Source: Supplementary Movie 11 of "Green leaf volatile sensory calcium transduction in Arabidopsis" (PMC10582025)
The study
The authors expose living Arabidopsis plants to volatile compounds of the kind released by damaged leaves, film cytosolic calcium with a wide-field fluorescence microscope, and ask which compounds and which leaf tissues are involved.

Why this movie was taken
It is one of a set of four made with plants carrying the same calcium sensor in different tissues (guard cells, mesophyll, vasculature, epidermis). Here GCaMP3 (green, brighter when cytosolic calcium rises) is driven by the ATML1 promoter, used to express it selectively in epidermal cells. The view is a single panel showing leaf 1 of a plant about two weeks old, on agar medium. The green leaf volatile (Z)-3-hexenal (Z-3-HAL) evaporates from 10 µl of solution in a small plastic tube placed 5 mm from the leaf tip; the tube is probably the ring at the right edge, but it is not labelled. The printed clock runs from 0 to 1200 s; 0 s is taken to be when the solution was applied. No scale bar is visible in the frames seen.

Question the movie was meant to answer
Does calcium in epidermal cells change during exposure to Z-3-HAL, and if so, when and where in the leaf?

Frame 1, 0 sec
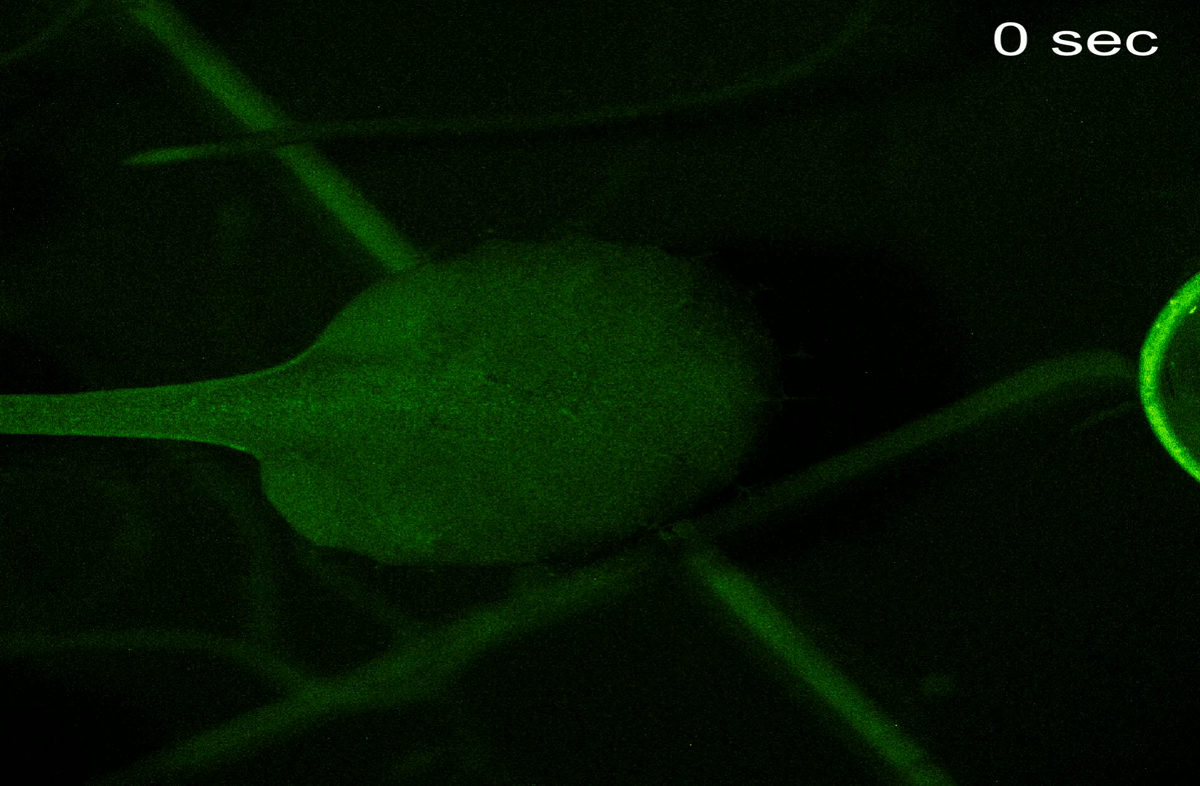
The epidermis of this young leaf is at rest, its cytosolic calcium presumably low from petiole to tip. Epidermal pavement cells form the leaf's outer skin, sealed by a waxy cuticle and interrupted by stomatal pores that lead to the air spaces around the mesophyll. Plant cells generally hold cytosolic calcium near 100 nM by pumping it into the vacuole, the ER and the wall, so opening channels lets calcium rush in as a signal. GCaMP3 reports this because calcium-bound calmodulin in the sensor makes its GFP part fluoresce more strongly. With ATML1 driving it, the signal should come mainly from epidermal cells, though wide-field imaging cannot exclude leaf autofluorescence. ATML1 is also active in the outermost cells of the root meristem (PMC7913478), so root tips can carry the sensor.

Damaged leaves make Z-3-HAL from membrane fatty acids. The experiment asks whether its vapour raises calcium in epidermal cells, and whether the rise starts nearest the source. Because vapour may enter through stomata, the epidermis could respond directly or only after inner tissues do.

At 0 s the blade glows dimly, with no bright patch or front. The tip's midline has about two-thirds the signal of the base and petiole, and the margin beside it is dimmer still, so later changes are best judged against each region's own start. The bright ring is probably fluorescent plastic, not calcium signal.

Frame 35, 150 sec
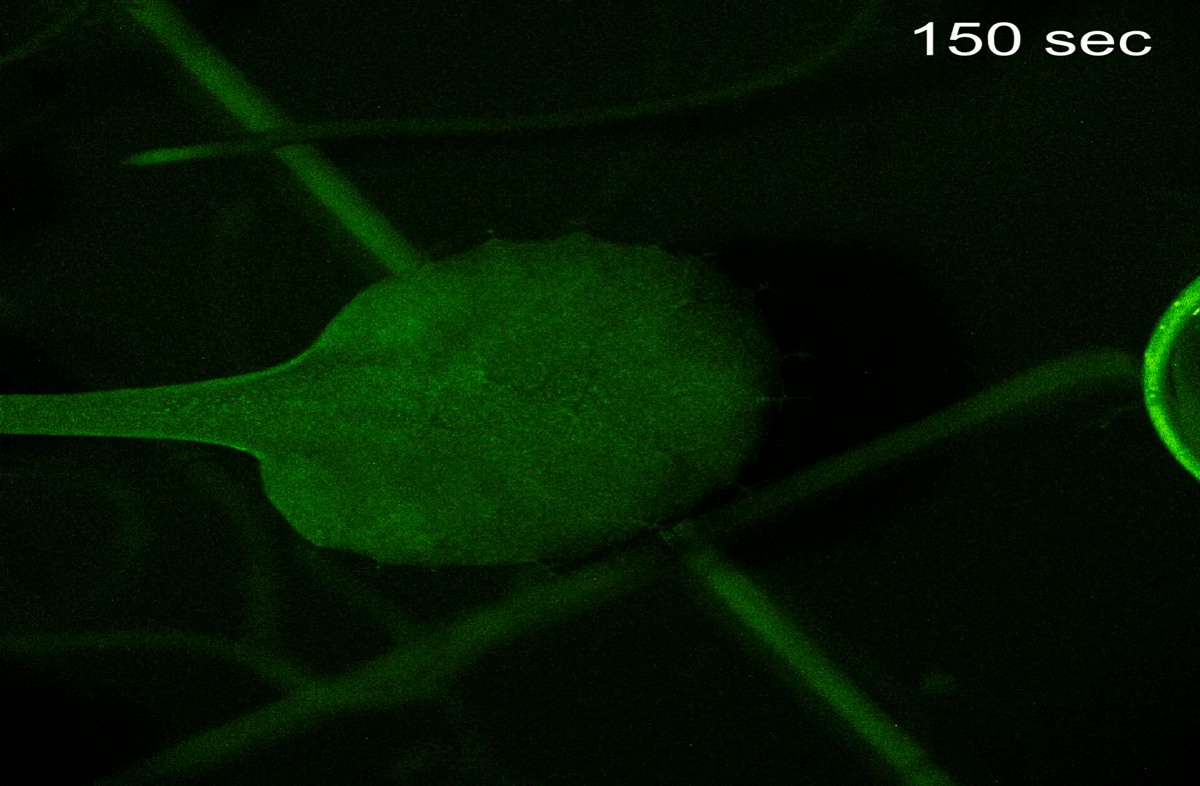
The epidermis has not mounted a clear calcium response in the first 150 s. Between about 30 and 75 s the GCaMP3 signal does step up, by roughly a fifth at the tip, somewhat less on the flanks and about a tenth in the basal shoulders, while the basal midline and petiole hardly change; it then stays flat. Over the same seconds the upper margin sharpens and its trichomes stand out more, so the blade probably settled into better focus. A small, early calcium rise at the tip could be hidden in this step.

A small volatile should diffuse 5 mm through still air within seconds, and vapour does seem to act early: in the companion plants, veins, mesophyll and guard cells near the tip all brighten clearly from roughly 65 to 120 s. Different plants and placements limit the comparison, but it argues against a simple delay in vapour arrival. More likely, epidermal cells are less sensitive, receive less vapour through the cuticle, or wait on tissue beneath; this movie cannot separate these possibilities.

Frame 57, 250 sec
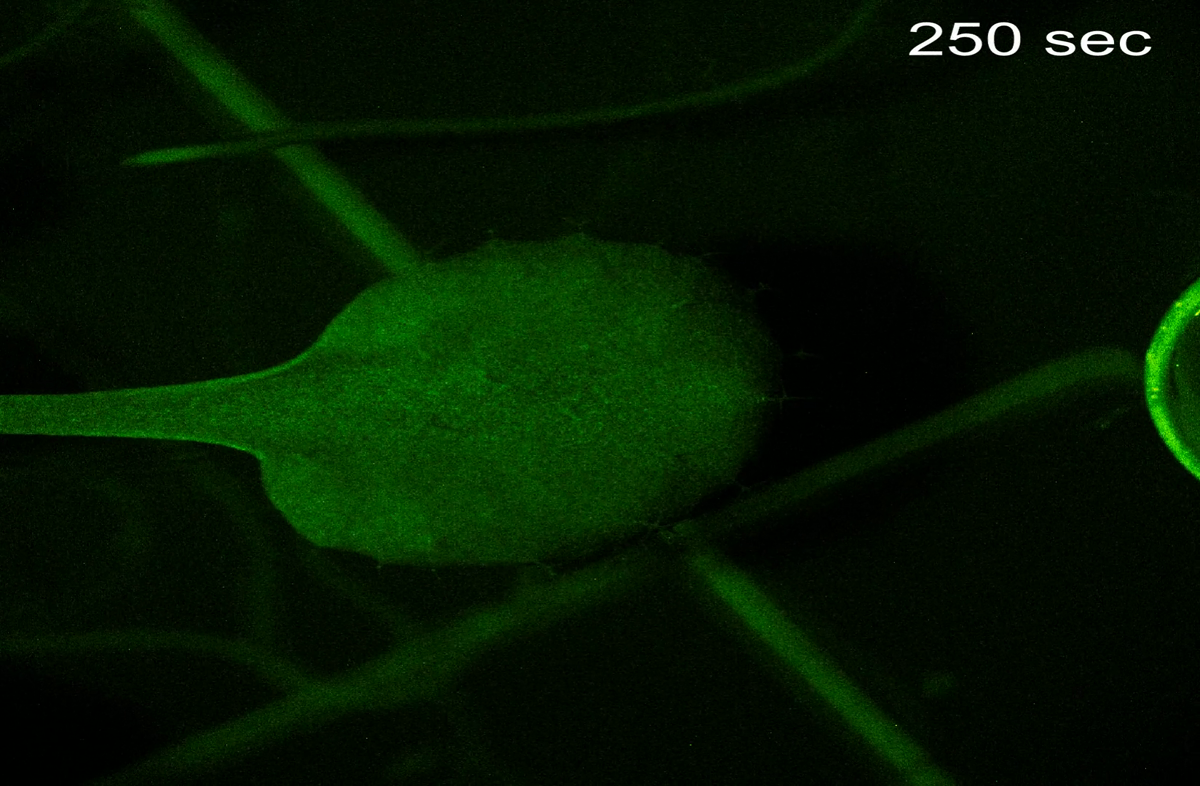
The epidermis may be starting a faint calcium rise near the tip, though most of it remains close to rest at 250 s. From about 170 s the GCaMP3 signal at the distal midline creeps up by roughly a tenth, with less at mid-blade, about 5% on the flanks and 3% in the basal shoulders. The petiole and presumed tube stay level, so brighter illumination does not explain it. The thin root gains about as much as the tip. The patchiness in the basal shoulders stays in place without spreading, which fits uneven sensor expression or leaf curvature.

This drift is small, and a slow focus change could still contribute. If real, it means a few cells nearest the source, or many cells weakly, are letting calcium in. It is slow for this leaf: in the companion plants, guard cells, mesophyll and veins have already responded from tip to base by this time. That order fits vapour entering through stomata and reaching pavement cells late, but it also fits a less sensitive epidermis.

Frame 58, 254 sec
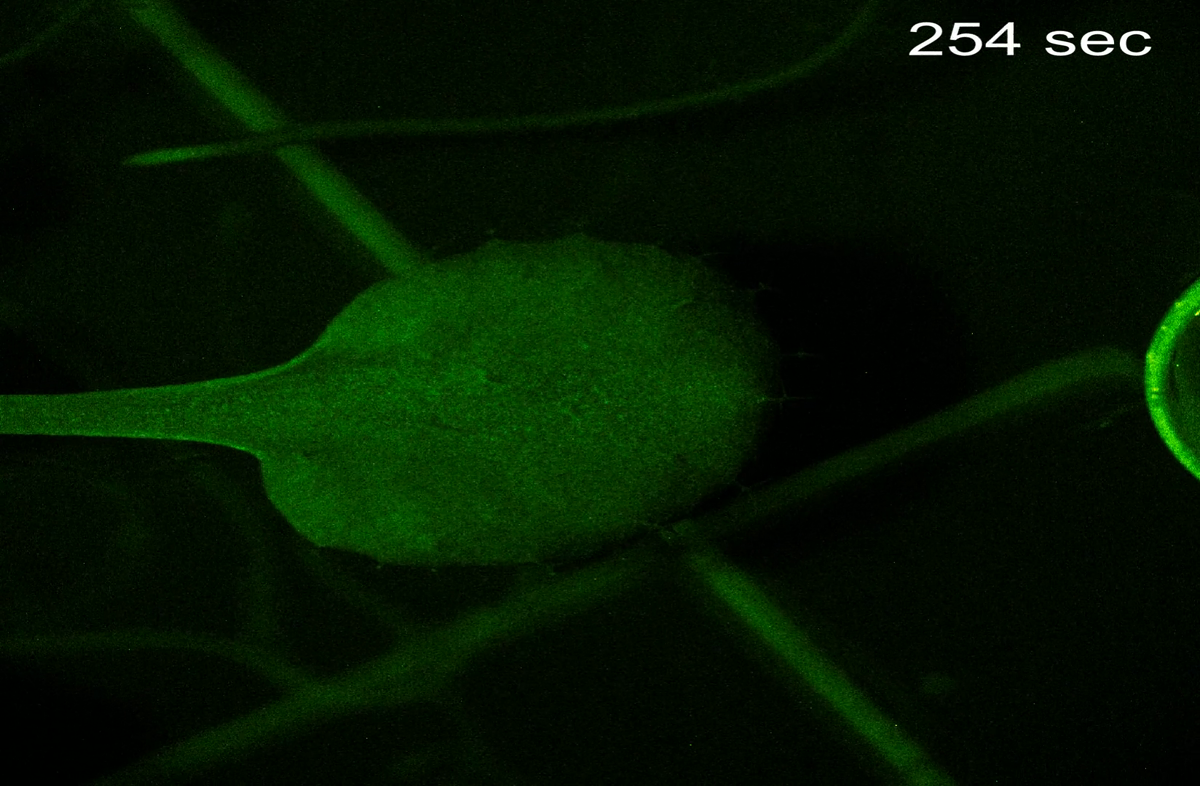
Epidermal calcium has probably not changed in these four seconds. The GCaMP3 signal drops by a few percent over most of the blade in a single frame, but the presumed tube and the bare agar drop by at least as much, and the petiole and thin root dip too. Plastic and agar hold no sensor, so this is a fall in illumination or detection, not pavement cells pumping calcium out in step.

The dip therefore says nothing against the faint, tip-biased drift of the previous minute, which built gradually while the tube stayed level. In other plant tissues, clearing cytosolic calcium after stress usually takes tens of seconds or longer and is staggered between cells, so a true recovery should not look like this. More than four minutes into exposure, the epidermal response is at best weak; continued growth from the tip would confirm it.

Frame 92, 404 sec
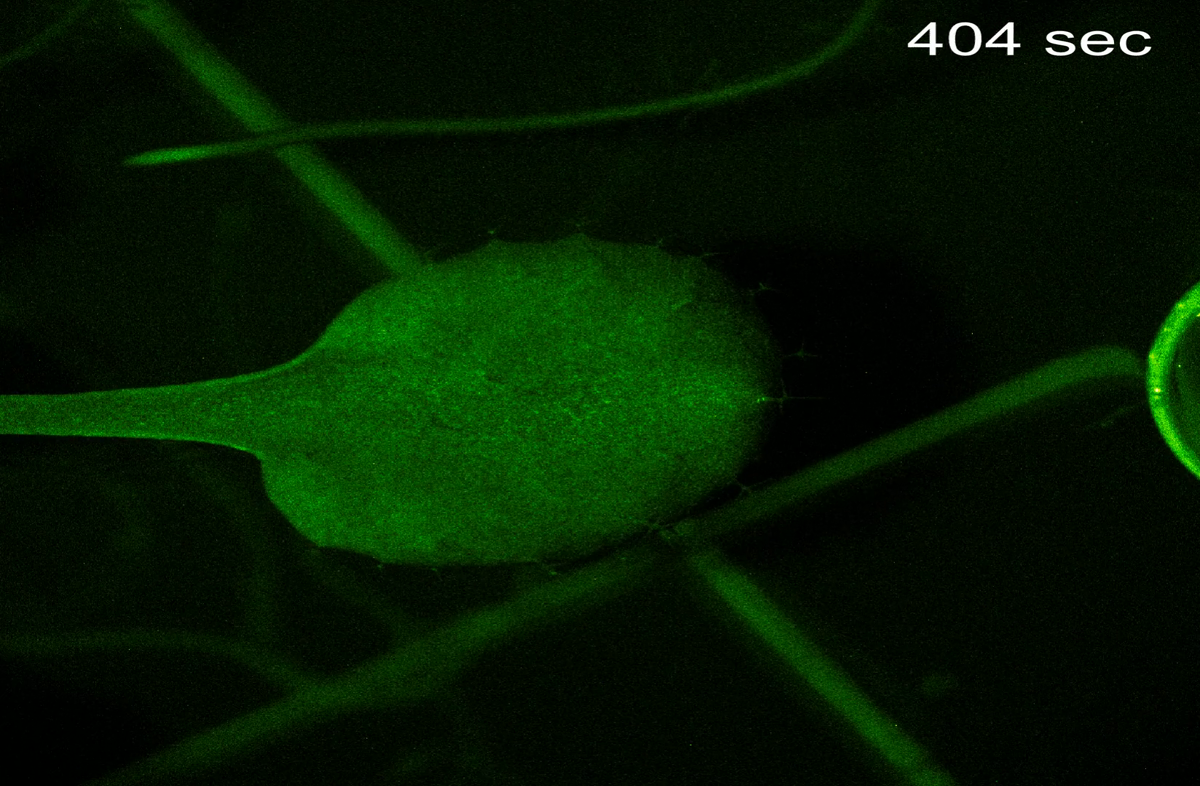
Epidermal cells are now raising their signal slowly, more than six minutes into exposure, and those nearest the source lead. GCaMP3 signal has grown by about a quarter at the tip and mid-blade since 270 s, by about a sixth on the flanks and by a tenth to a seventh in the basal shoulders and basal midline, all after allowing for a small brightness step at about 306 s that the presumed tube shares. The petiole gains only a few percent. The order is graded from tip to base, with no sharp front. Marginal trichomes, which are also epidermal cells, brighten too, although the leaf edge gets no sharper, so focus alone does not explain them.

The thin root brightens as much as the tip, so the response is not confined to the leaf.

The slow, graded build-up suggests that more and more cells are reaching an effective dose, rather than one signal racing from cell to cell. If the signal is calcium, entry into the cytosol now outpaces removal by pumps. Vapour reaching pavement cells through the cuticle, or from the air spaces beneath, could explain the delay; the movie cannot tell which.

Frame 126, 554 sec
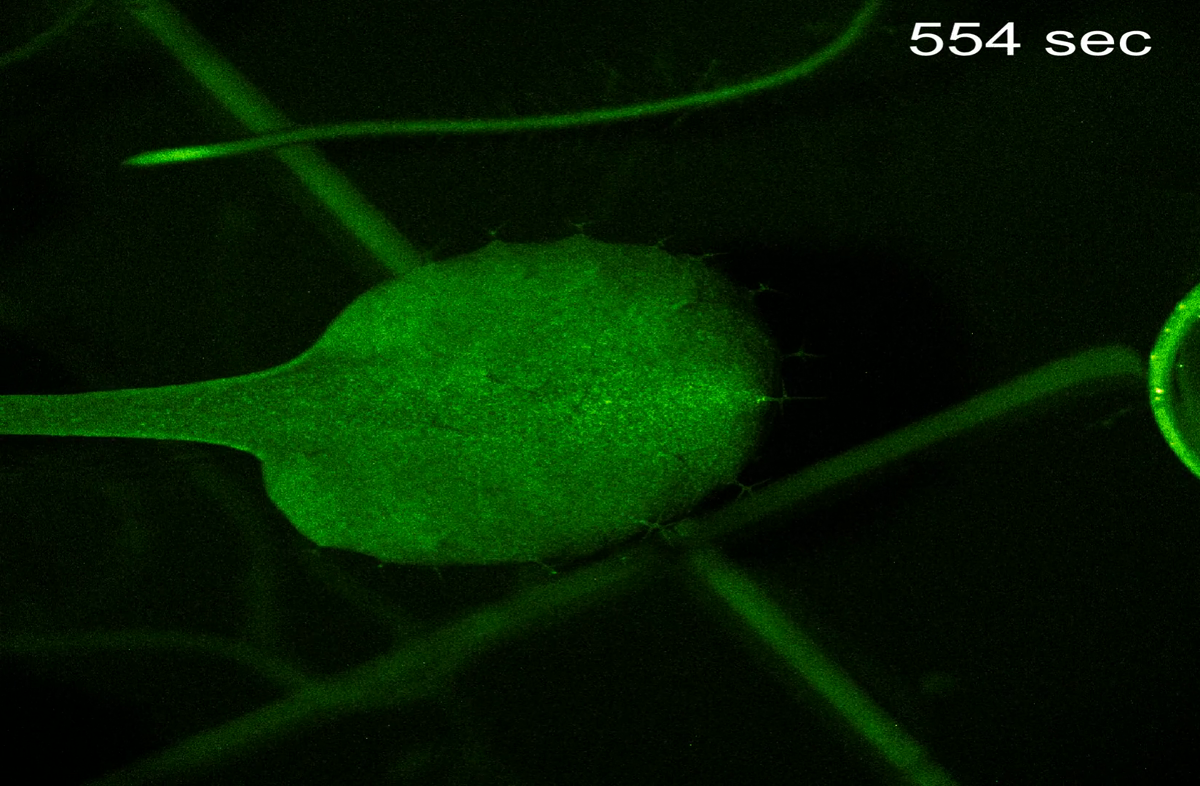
Epidermal cells near the leaf tip are now raising cytosolic calcium further, if GCaMP3 is read at face value. The signal along the distal midline and mid-blade grows by about a third between 404 and 554 s, fastest after 500 s, while the flanks, shoulders and basal midline gain about half as much and the petiole almost nothing. The thick roots nearby and the presumed tube stay level, so stronger illumination is an unlikely cause. The thin root gains as much as the tip, and its own tip more; it has scarcely moved, so this is probably not refocusing.

The gain is grainy, with bright specks among dimmer neighbours that keep their places, suggesting that cells or small groups respond unequally. No sharp front sweeps toward the petiole. This fits local vapour dose, highest at the tip, gradually pushing more cells to let calcium in, better than a fast relayed wave. Cells over the midrib might also respond to signals from tissue beneath, and its raised surface could exaggerate the pattern; the movie cannot separate these.

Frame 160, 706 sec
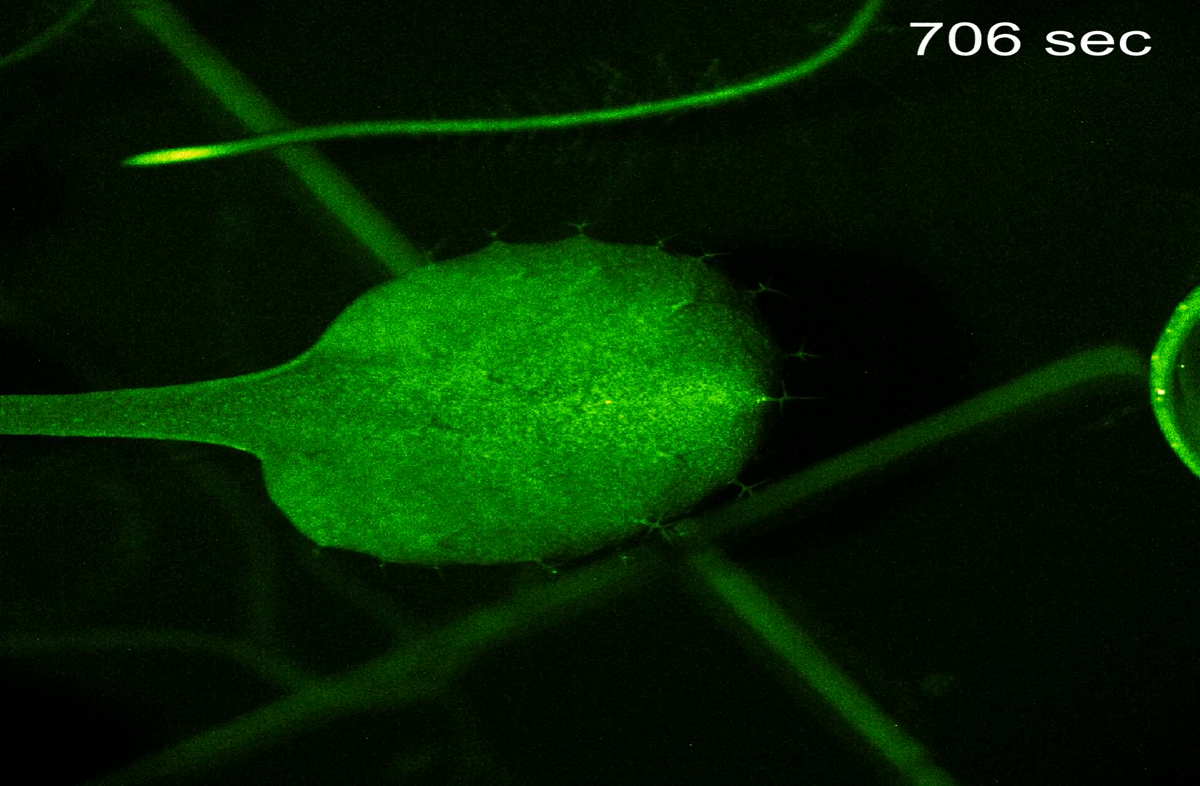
The epidermal response now covers more of the leaf, with the strongest signal from mid-blade to the tip. GCaMP3 signal there climbs steadily by nearly half between 554 and 706 s, and mid-blade draws level with the tip. The basal midline gains about a third and the flanks and shoulders a fifth to a third. The petiole gains under a tenth, close to the presumed tube's small drift, so illumination cannot explain the pattern.

The build-up has no reversal, so calcium entry may still outpace removal as the hexenal dose inside the leaf rises. A caution applies. In the companion guard-cell and vein lines, after the labelled cells have responded, the tissue between them also begins to glow along the distal midline by about this time, and trichomes brighten. Either those lines express some sensor elsewhere, or leaf autofluorescence is growing, so part of the signal here may not be epidermal calcium.

The thin root brightens along its length and nearly doubles at its tip, despite lying farther from the presumed source. Vapour probably reaches its cells directly.

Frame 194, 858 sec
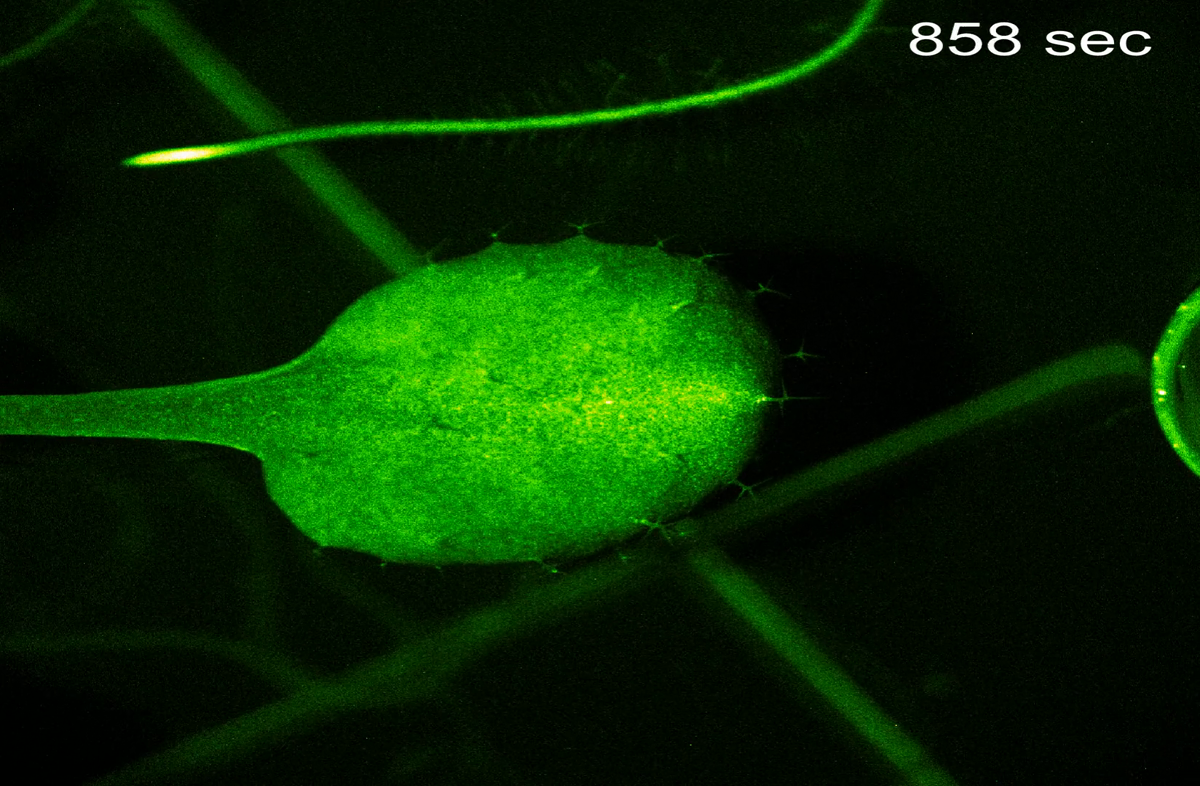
Epidermal signal is still rising 14 minutes into exposure, and the response now involves most of the blade. GCaMP3 brightens steadily throughout these 150 s, by almost half at mid-blade and the basal midline and by a quarter to a third on the flanks and shoulders, and mid-blade now exceeds the tip. The brightest specks intensify in place instead of travelling, so the same cells or small groups seem to be accumulating calcium. The petiole and thick roots gain much less.

The distal margin beside the tip still looks dark, but it was dark from the start. Relative to its own resting level it has risen about two and a half times, close to the flanks, and it was among the first regions to rise. It therefore supports early exposure at the end of the leaf nearest the source; its dimness probably reflects less sensor or tissue, or curvature out of focus.

A rise this long requires continued calcium entry or weakened removal, unless autofluorescence contributes. Z-3-hexenal can yield reactive unsaturated aldehydes, and high doses damage Arabidopsis leaves (PMC3340338), so mounting chemical stress might affect both, but this is a guess. The thin root's tip also keeps brightening.

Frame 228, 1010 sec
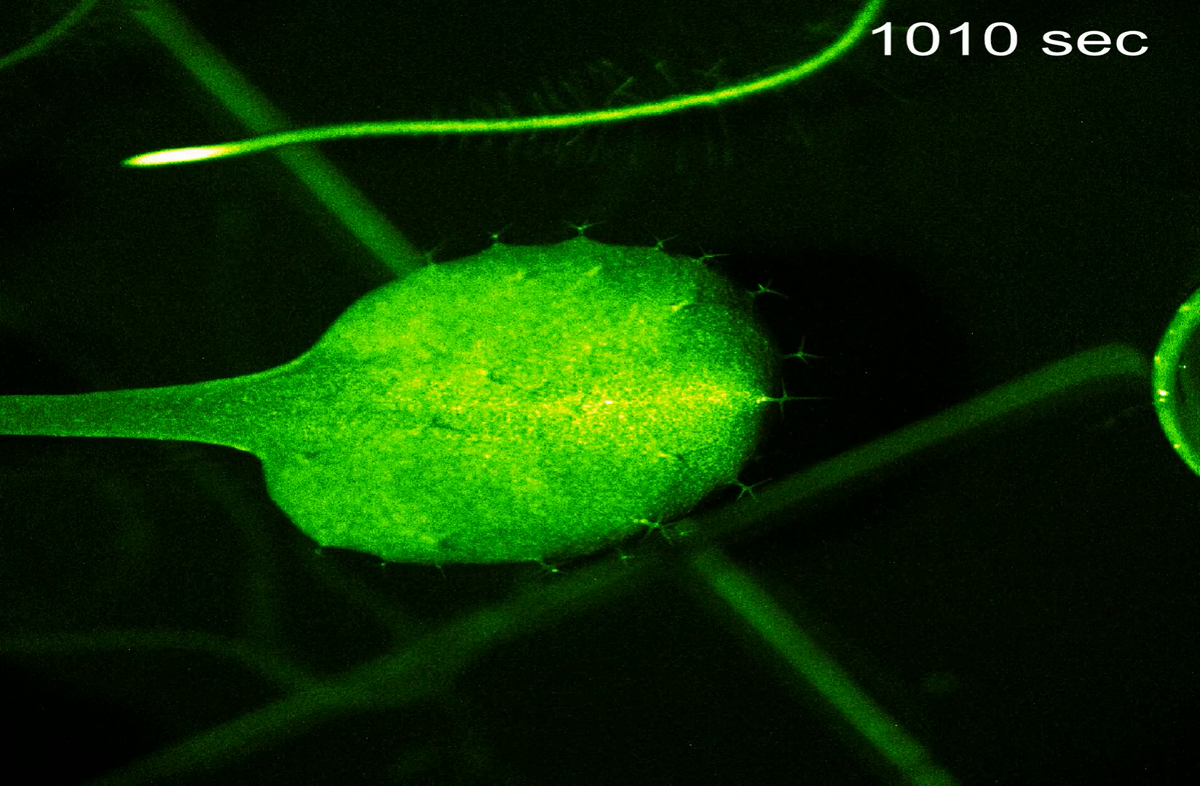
Epidermal signal is still rising nearly 17 minutes into exposure, with no sign of recovery. GCaMP3 climbs steadily through this interval, and the basal midline now gains fastest, by about two-fifths, so the strong midline zone extends from the distal half toward the base while the flanks and basal shoulders brighten alongside it. The petiole gains under a tenth, and the thick roots and presumed tube barely change.

Taking each region from its level near 270 s, a 50% gain reached the distal midline at about 450 s, the basal midline at 645 s and the junction with the petiole at nearly 790 s. If the tube stands 5 mm from the tip, that is roughly a millimetre a minute. In the companion mesophyll line the response crossed the blade in about a minute and a half, so this is slower. It favours cells responding separately as dose or chemical stress builds from the tip, although tissue around the midrib could also aid slow spread.

The persistent rise suggests that removal is not restoring resting calcium, perhaps because entry continues or energy-dependent pumps are impaired. Rising autofluorescence could also give a signal that never falls. Whether this is regulated signalling or early injury remains unclear.

